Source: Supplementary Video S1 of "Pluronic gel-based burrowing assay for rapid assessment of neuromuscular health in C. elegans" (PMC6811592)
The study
The authors develop an assay in which C. elegans are placed at the bottom of a well, covered with Pluronic F-127 (a transparent gel that is liquid when cool and sets at room temperature), and given an attractant on top of the gel. They use it to assess neuromuscular function.

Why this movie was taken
It illustrates the basic assay. Wild-type animals (day 1 adults in the study's experiments) are in 26% w/w gel, with E. coli bacteria, their food, placed as the attractant on the top surface at t = 0. The view is of the region of the top surface carrying the attractant. It is a single greyscale transmitted-light panel with no fluorescent marker. The file opens with a title card. It is a time lapse of the 2-hour assay, with a printed clock (h:min:s) reading 01:59:40 at the end; the frame interval is not stated. Scale bar 500 µm. Gel height and number of animals are not given for this movie.

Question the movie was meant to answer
How do the number, position and movement of animals at the attractant on the gel surface change, if at all, over the assay?

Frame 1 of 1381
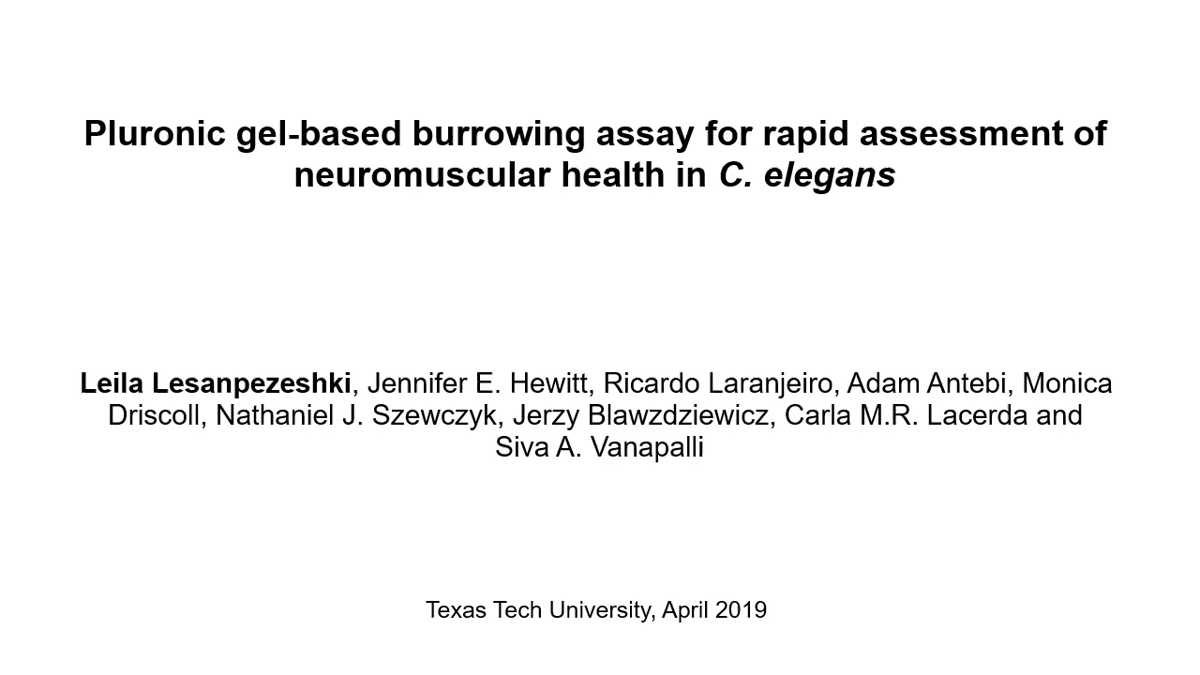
Adult C. elegans will have to push upward through a gel to reach food. Each worm is a tube about a millimetre long, held stiff by internal pressure and a flexible cuticle, and driven by 95 body-wall muscle cells in four longitudinal strips. Motor neurons excite muscle on one side while inhibiting the other, so bends travel along the body and thrust it forward. From other work, worms detect bacterial odours mainly with the AWA and AWC neurons and soluble cues with ASE and other amphid neurons, and interneurons turn rising or falling signal into longer runs or more turns. Set Pluronic resists each bend far more than liquid does, so burrowing should demand stronger muscle output than swimming.

The assay joins these steps: an animal appears at the E. coli only if it senses the cue, steers toward it and generates enough force to climb. Arrivals therefore report neuromuscular capacity, but sensation and motivation too. Once there, well-fed worms commonly slow and stay, partly through dopamine and serotonin signalling, so departures will matter as well as arrivals.

This frame is only the title card; no animal, gel or bacteria is shown, so the starting state at the surface is still unknown.

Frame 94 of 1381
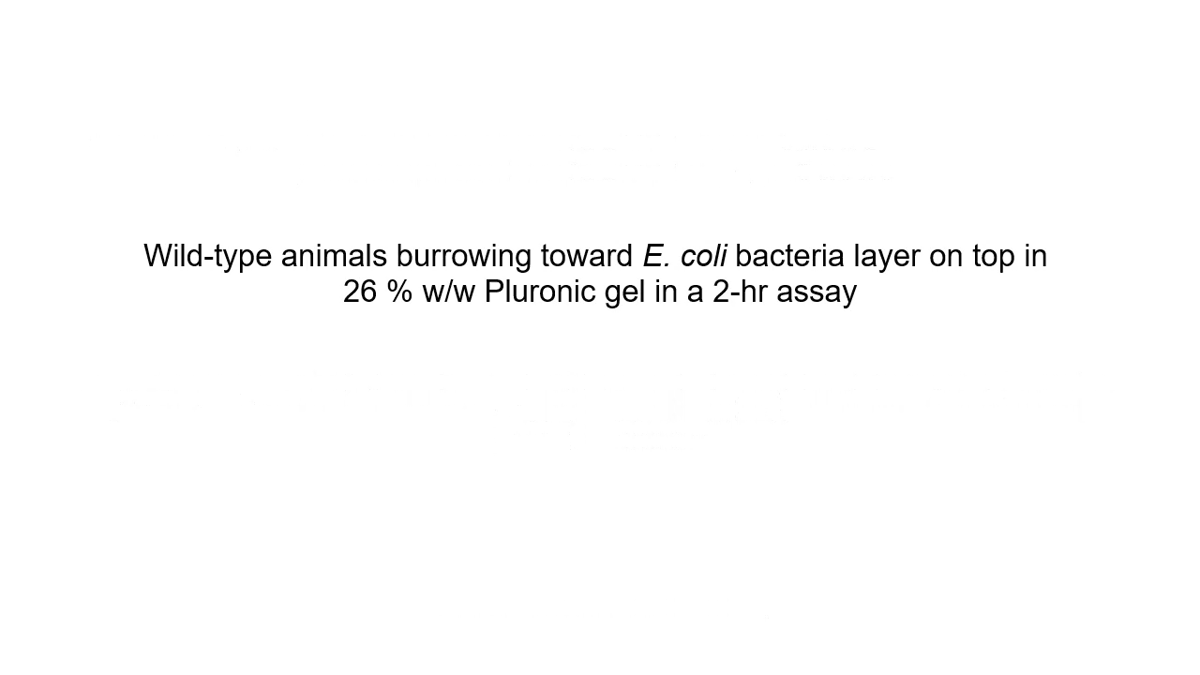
No animal has been shown yet: this is a second caption card, so it says nothing about how the worms behave. It does fix the conditions: wild-type animals with intact sensory neurons and muscle, a layer of E. coli on top, 26% w/w gel and two hours to climb.

The concentration matters because, at room temperature, Pluronic F-127 molecules gather into micelles that pack into a soft solid. Such a gel holds its shape until stressed past its yield point, so a burrowing worm probably has to make the material give way around its head and body with each bend, while pushing against the gel that has not yielded. Small molecules released by the bacteria should still diffuse down through the water between micelles, setting up a gradient that takes time to reach the bottom. Any delay before the first arrivals could therefore reflect cue spread as well as climbing time.

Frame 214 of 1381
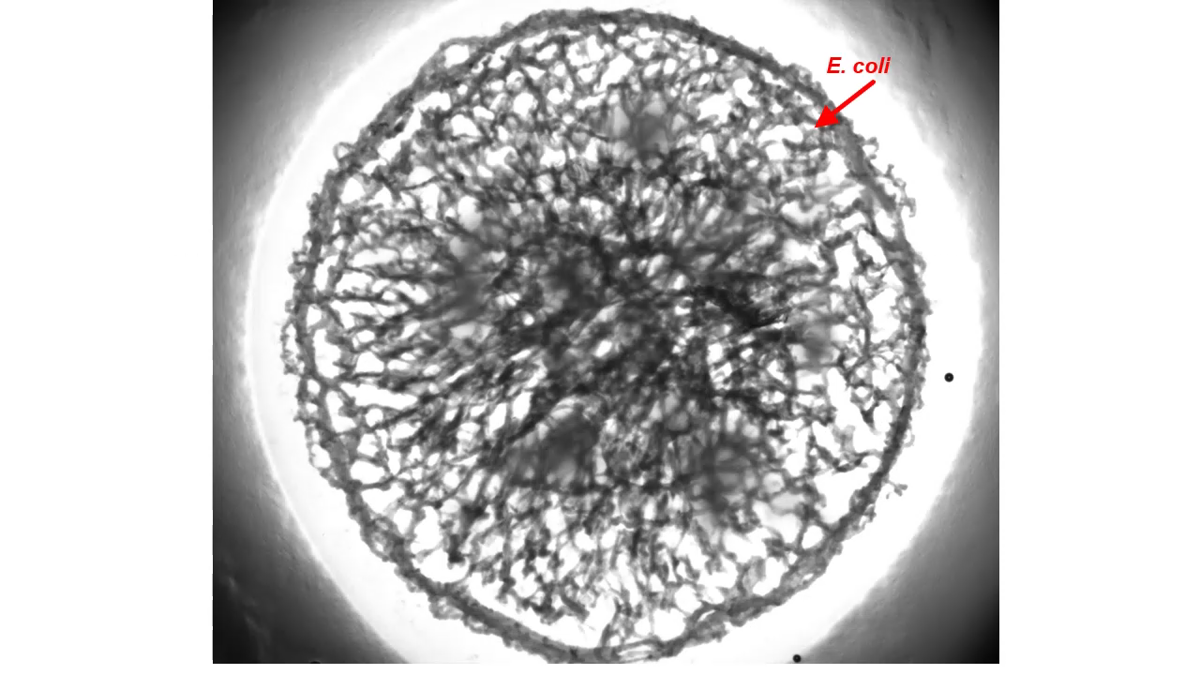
The food is in place, and no worm can be recognised on it yet, so this is the first view of the destination, with no clock to date it. The labelled *E. coli* form a roughly circular patch that blocks transmitted light. The bacteria are not an even lawn but a network of dense strands around clear gaps, thickest toward the centre and bounded by a denser rim. They probably clumped as the concentrated suspension spread and lost water to the gel or air, with drying carrying cells to the edge; a single frame cannot show that process.

For the worms, the patch is both odour source and meal. Cues from neighbouring strands should blend as they diffuse down, giving animals deep in the gel a broad gradient rather than a map of the strands. Animals may already be climbing below the focal plane, and the strands could hide a motionless one, so absence here does not mean inactivity.

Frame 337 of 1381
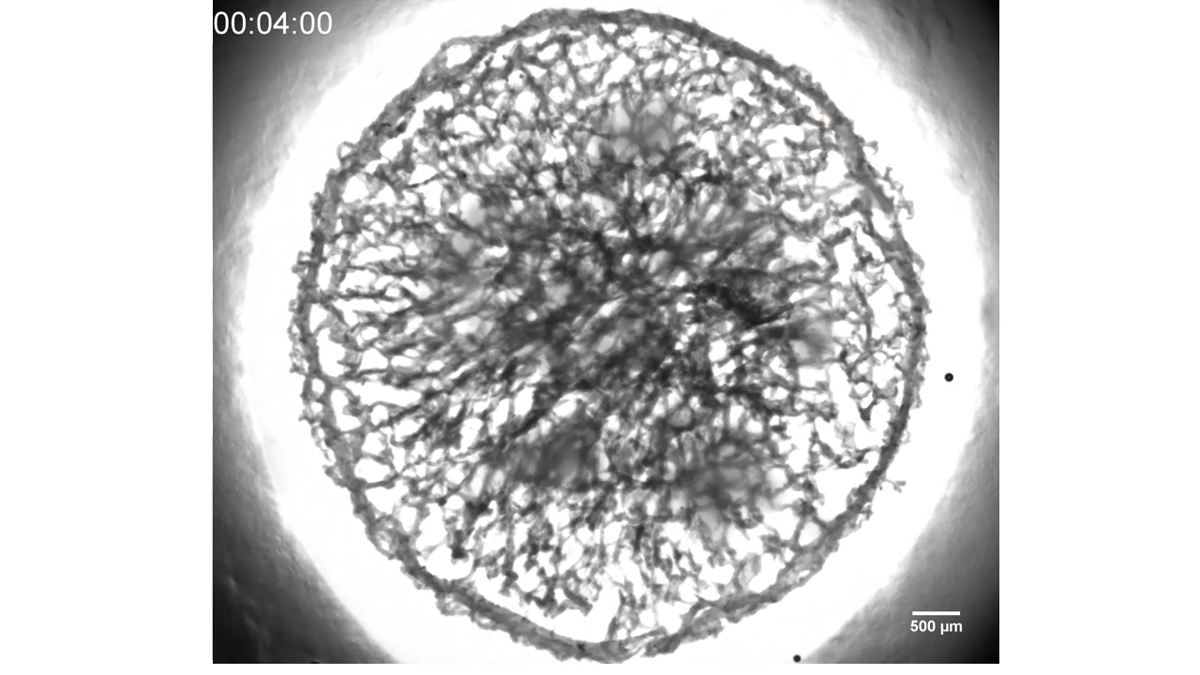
Four minutes in, no burrowing worm can be made out at the food. A day-1 adult, about 1 mm long, would span two scale bars and should stand out in the clear margin around the patch, though less surely among the central strands. The climbers are probably still below the focal plane. Little cue may have reached them: from typical diffusion rates, a small molecule spreads roughly half a millimetre in water in four minutes, and probably less through packed micelles. Random burrowing could bring animals up before a full gradient forms.

The *E. coli* network keeps its layout, so its clumping was essentially complete before timing began. The patch as a whole lets through steadily more light, and a broader, softer-edged bright zone appears outside the rim, probably because the suspension's liquid is wetting or entering the gel. Besides this smooth trend, a few soft shadows among the central strands darken, fade or shift within about a minute. Out-of-focus animals moving below the patch could cast these, but none is sharp enough to identify.

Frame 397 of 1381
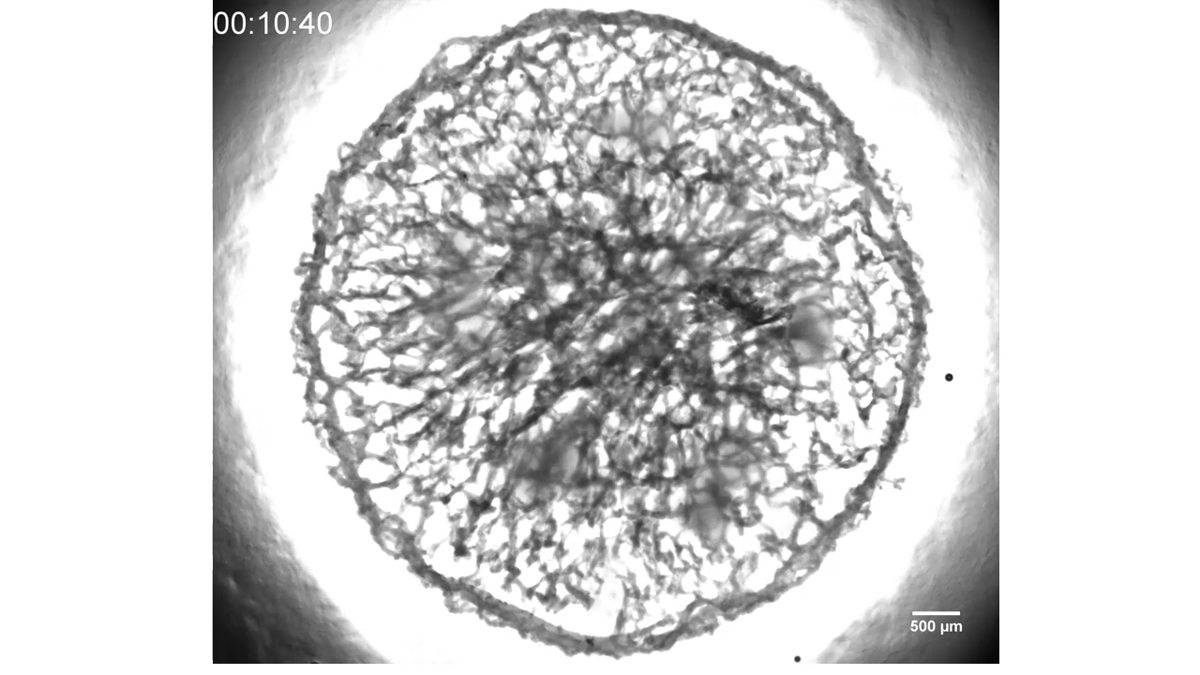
No burrower has visibly reached the *E. coli* by 10:40, but the worms may be showing themselves indirectly. Several soft shadows, a few hundred micrometres across, change shape and shift by part of their width behind strands that stay sharp and nearly fixed. One shadow below centre to the right reshapes repeatedly, while another deepens beside the densest strand. Out-of-focus animals beneath the patch are a likely cause: liquid entering the gel should spread steadily, whereas a bending worm would cast a wavering shadow.

The shadows stay blurred, so if they are worms, these are active without having clearly gained height, and their bending could be undirected burrowing. The patch also goes on lightening smoothly, most in its dense inner part and least toward the rim. Such a broad, gradual change fits bacterial material thinning or settling as liquid redistributes better than animals dispersing, though transmitted light cannot separate these. A resolved head or body among the strands would settle arrival.

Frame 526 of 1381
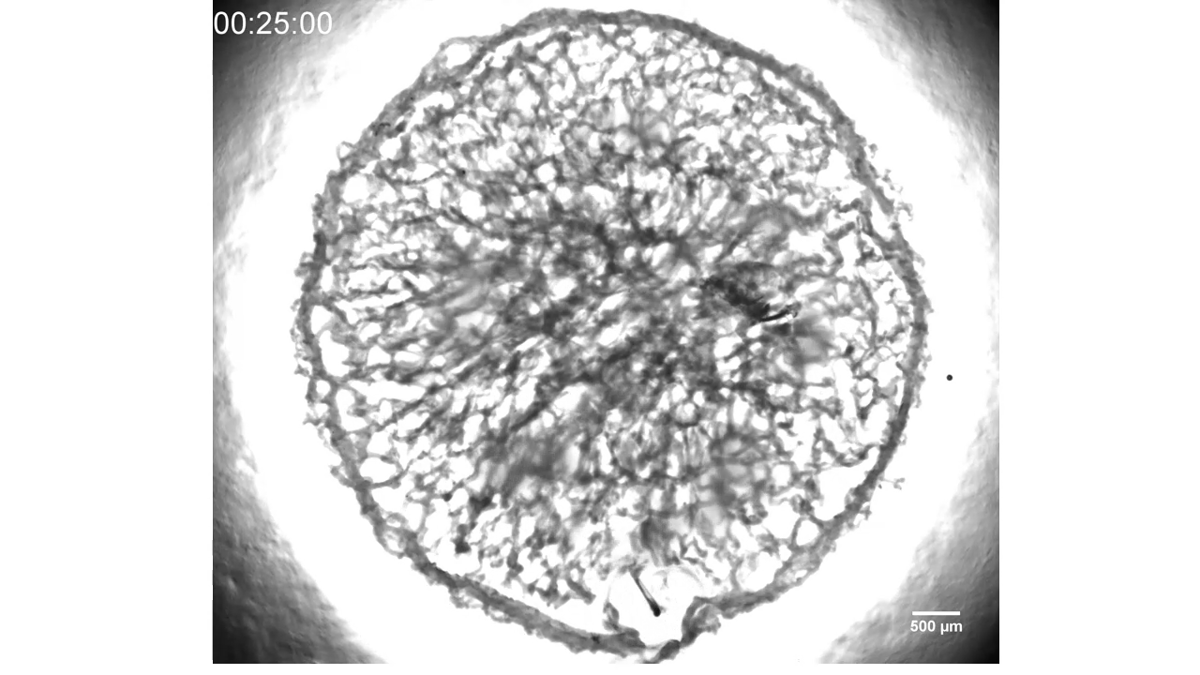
The first worm reaches the food in under a minute: a blurred shadow near the lower rim at 19:40 becomes a wavy, half-focused body at 20:00 and a sharp, sinuous one by 20:20. Reaching the surface means its muscles could drive it through the gel; one arrival cannot show whether it followed the cue or got there by chance.

From 20:40 the animal is tethered. One end stays within about 0.1 mm of the same point until 25:00 while the rest swings around it, from curved to nearly straight. Only about 500 µm is in focus at 25:00, so the fixed end probably marks where the body plunges into firm gel below. This holds it in place more simply than food-induced slowing would, though both may act; feeding cannot be resolved.

Around it, strands clear and the rim buckles. Within five minutes, this is more likely bacteria swept aside by its bending than eaten. The soft shadows elsewhere keep reshaping, and more strongly than at 10 minutes, without sharpening, so other animals are probably active below the surface, perhaps nearer to it.

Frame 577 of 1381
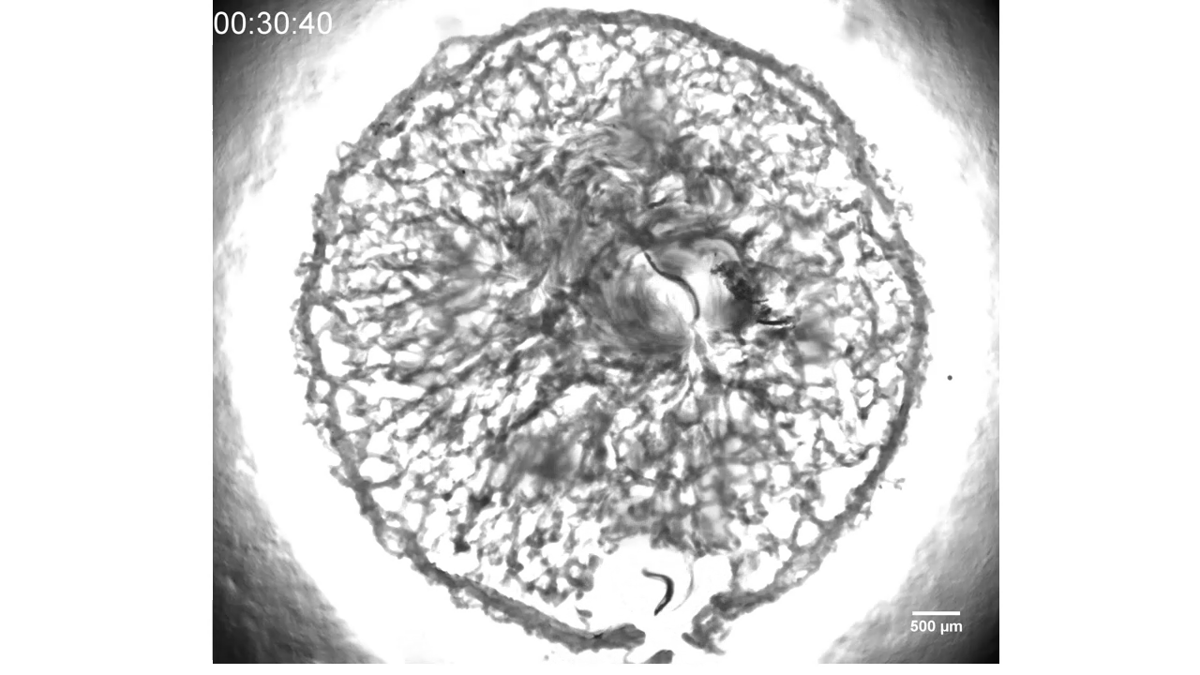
A second worm has reached the food, this time in the upper half of the patch, about midway between centre and rim. A short curved piece of body sharpens among the strands at 27:40, and about a millimetre of worm is in focus by 28:40, so its final emergence takes only about a minute.

Its muscles keep working after arrival: it shifts roughly 0.9 mm toward the centre over the next minute, then stops travelling. From about 29:40 one end holds its place while the rest sweeps to and fro, as in the first worm, so an end caught in firmer gel may hold it as much as food-induced slowing does. Each sweep drags the *E. coli* into swirls and opens a clear pocket, so bacteria are being displaced much faster than they could be eaten. Such flow suggests a soft, wet surface layer, probably gel diluted by the suspension.

The animal near the lower rim keeps bending around its own fixed end, widening its clearing and breaking the rim. Another shadow darkens to the left of the second worm, possibly a third climber.

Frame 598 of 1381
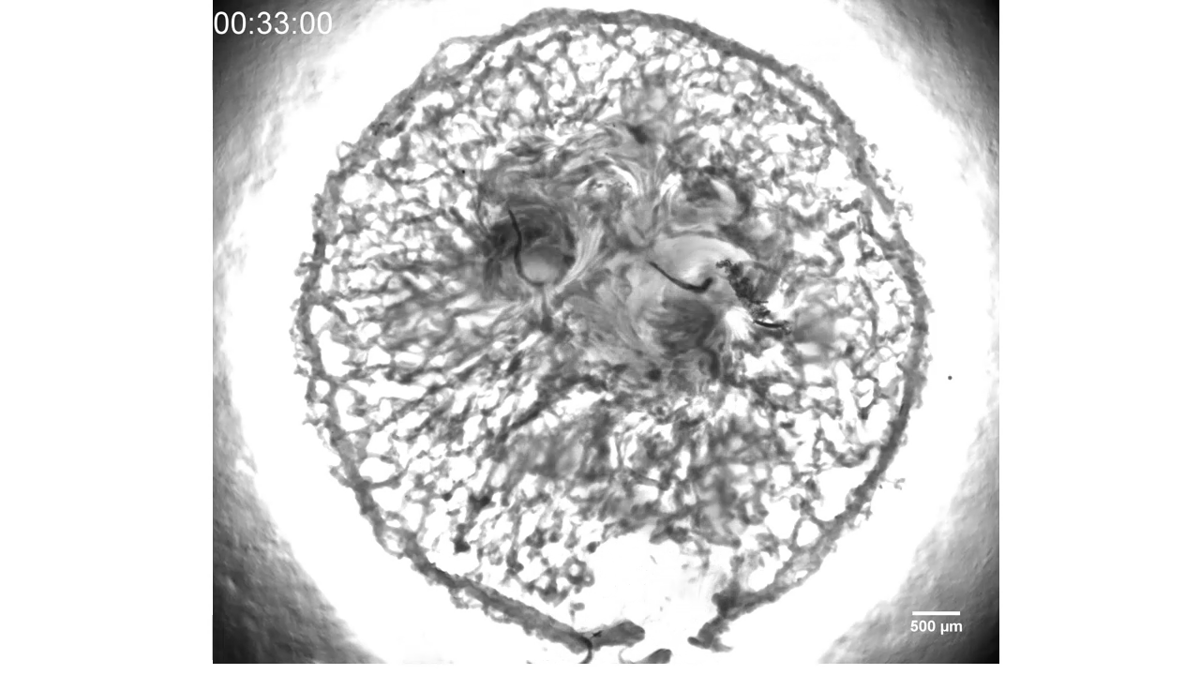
A third worm has broken through: only a short piece of it is in focus left of the patch's centre at 31:40, but by 32:20 most of a body is. It then shifts less than half a millimetre toward the centre while its bends wind the *E. coli* into a dark swirl around a clear pocket. It did not rise from the shadow I flagged as a possible third climber; that one has faded, perhaps as an animal moved deeper or away.

The central worm folds into a tight loop around 31:20–31:40, then straightens with one end still within about 0.2 mm of where it was held before. Such deep bends often reorient worms, but this one gains no ground, so it still looks tethered rather than simply dwelling on food.

The lower worm bends within its clearing until 32:40, then is gone by 33:00. A thin curved body at the broken rim, about 1 mm away, is probably the same animal leaving, now that its end has come free. A dark curve below the central worm may be a fourth climber.

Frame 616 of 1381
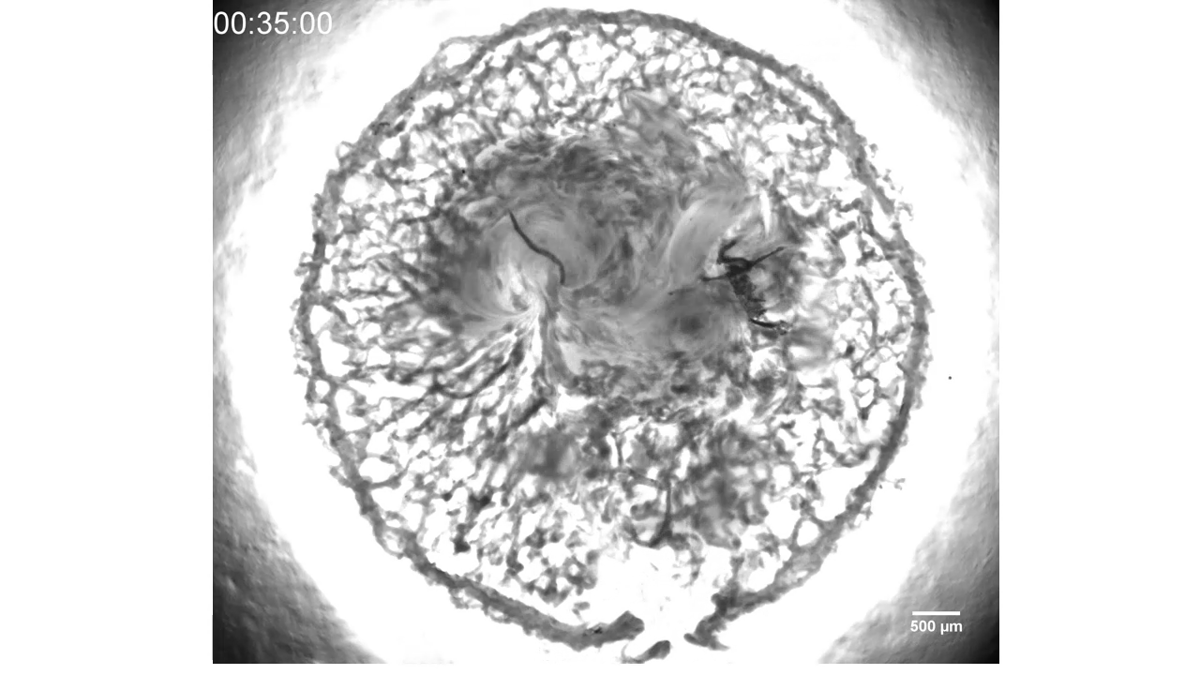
Several worms are now active at the food at once: about four to five bodies are in focus in some views, against three or so at 33:00. The suspected fourth climber sharpens below the central worm by 33:40, and others appear below the left worm and high in the patch. Because bodies drop out of focus within 20 seconds, some are probably moving between depths, so sightings cannot simply be added as arrivals.

The left worm holds one end almost fixed for two minutes while the rest of its body sweeps, drawing the *E. coli* strands into a converging fan. Its lingering may therefore reflect an end caught in firmer gel, rather than food-induced dwelling alone. Neighbouring swirls merge and the central network blurs, consistent with bending muscle stirring a softened layer.

A curved worm crosses the broken rim into the lower clearing at 34:00. If this is the earlier resident, its departure was only a brief excursion. Others gather around a grainy clump, where overlapping bodies prevent a firm count.

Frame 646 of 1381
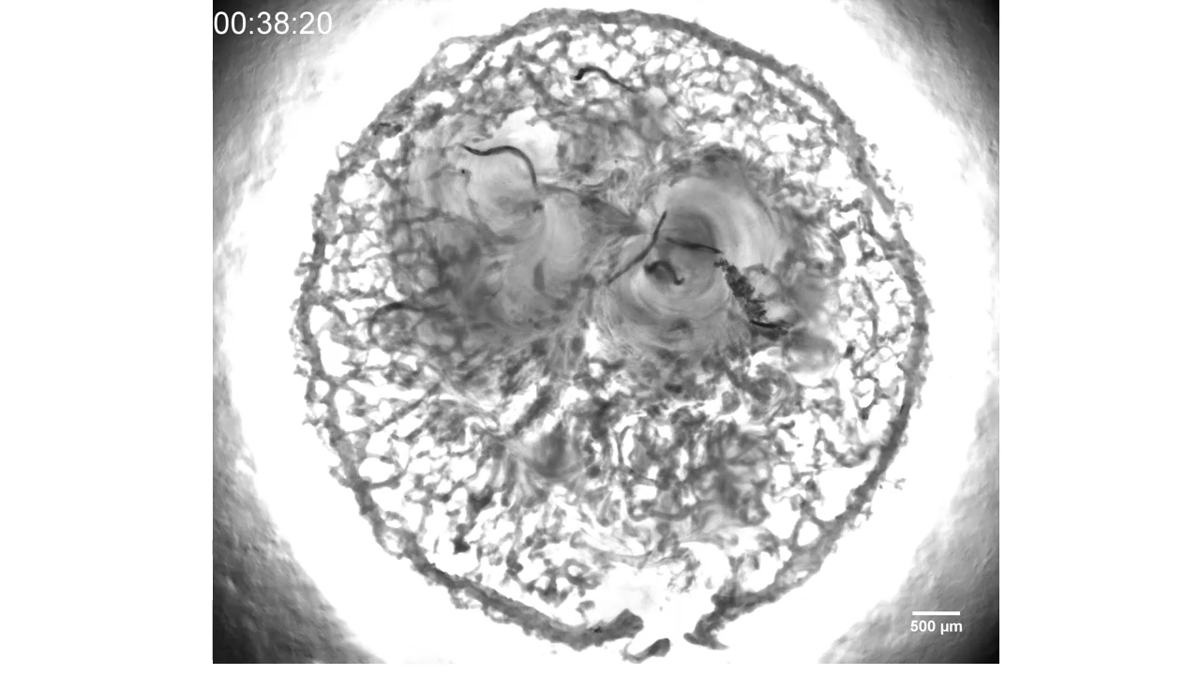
Several worms now work the food from fixed points, bending in place more than crawling. The left worm keeps one visible end still until about 37:40 while the rest sweeps. A newcomer in the upper left, possibly the animal seen at the rim at 35:40, does the same from 36:40, and so does a worm beside the grainy clump from 36:00. Three such cases strengthen my suggestion that firm gel, as well as dwelling on food, limits travel. Each fixed point could be where the body leaves firmer gel and enters the softened layer, though heads and tails cannot be told apart.

The muscle waves still do work: the right-hand swirl grows into arcs about a body length across, as an anchored, sweeping body would produce. The left fan loosens after 36:40, and by 38:20 its worm is no longer clearly in focus, perhaps freed or deeper.

About five bodies are in focus at 38:20, including one high in the patch, so the visible number has not clearly risen.

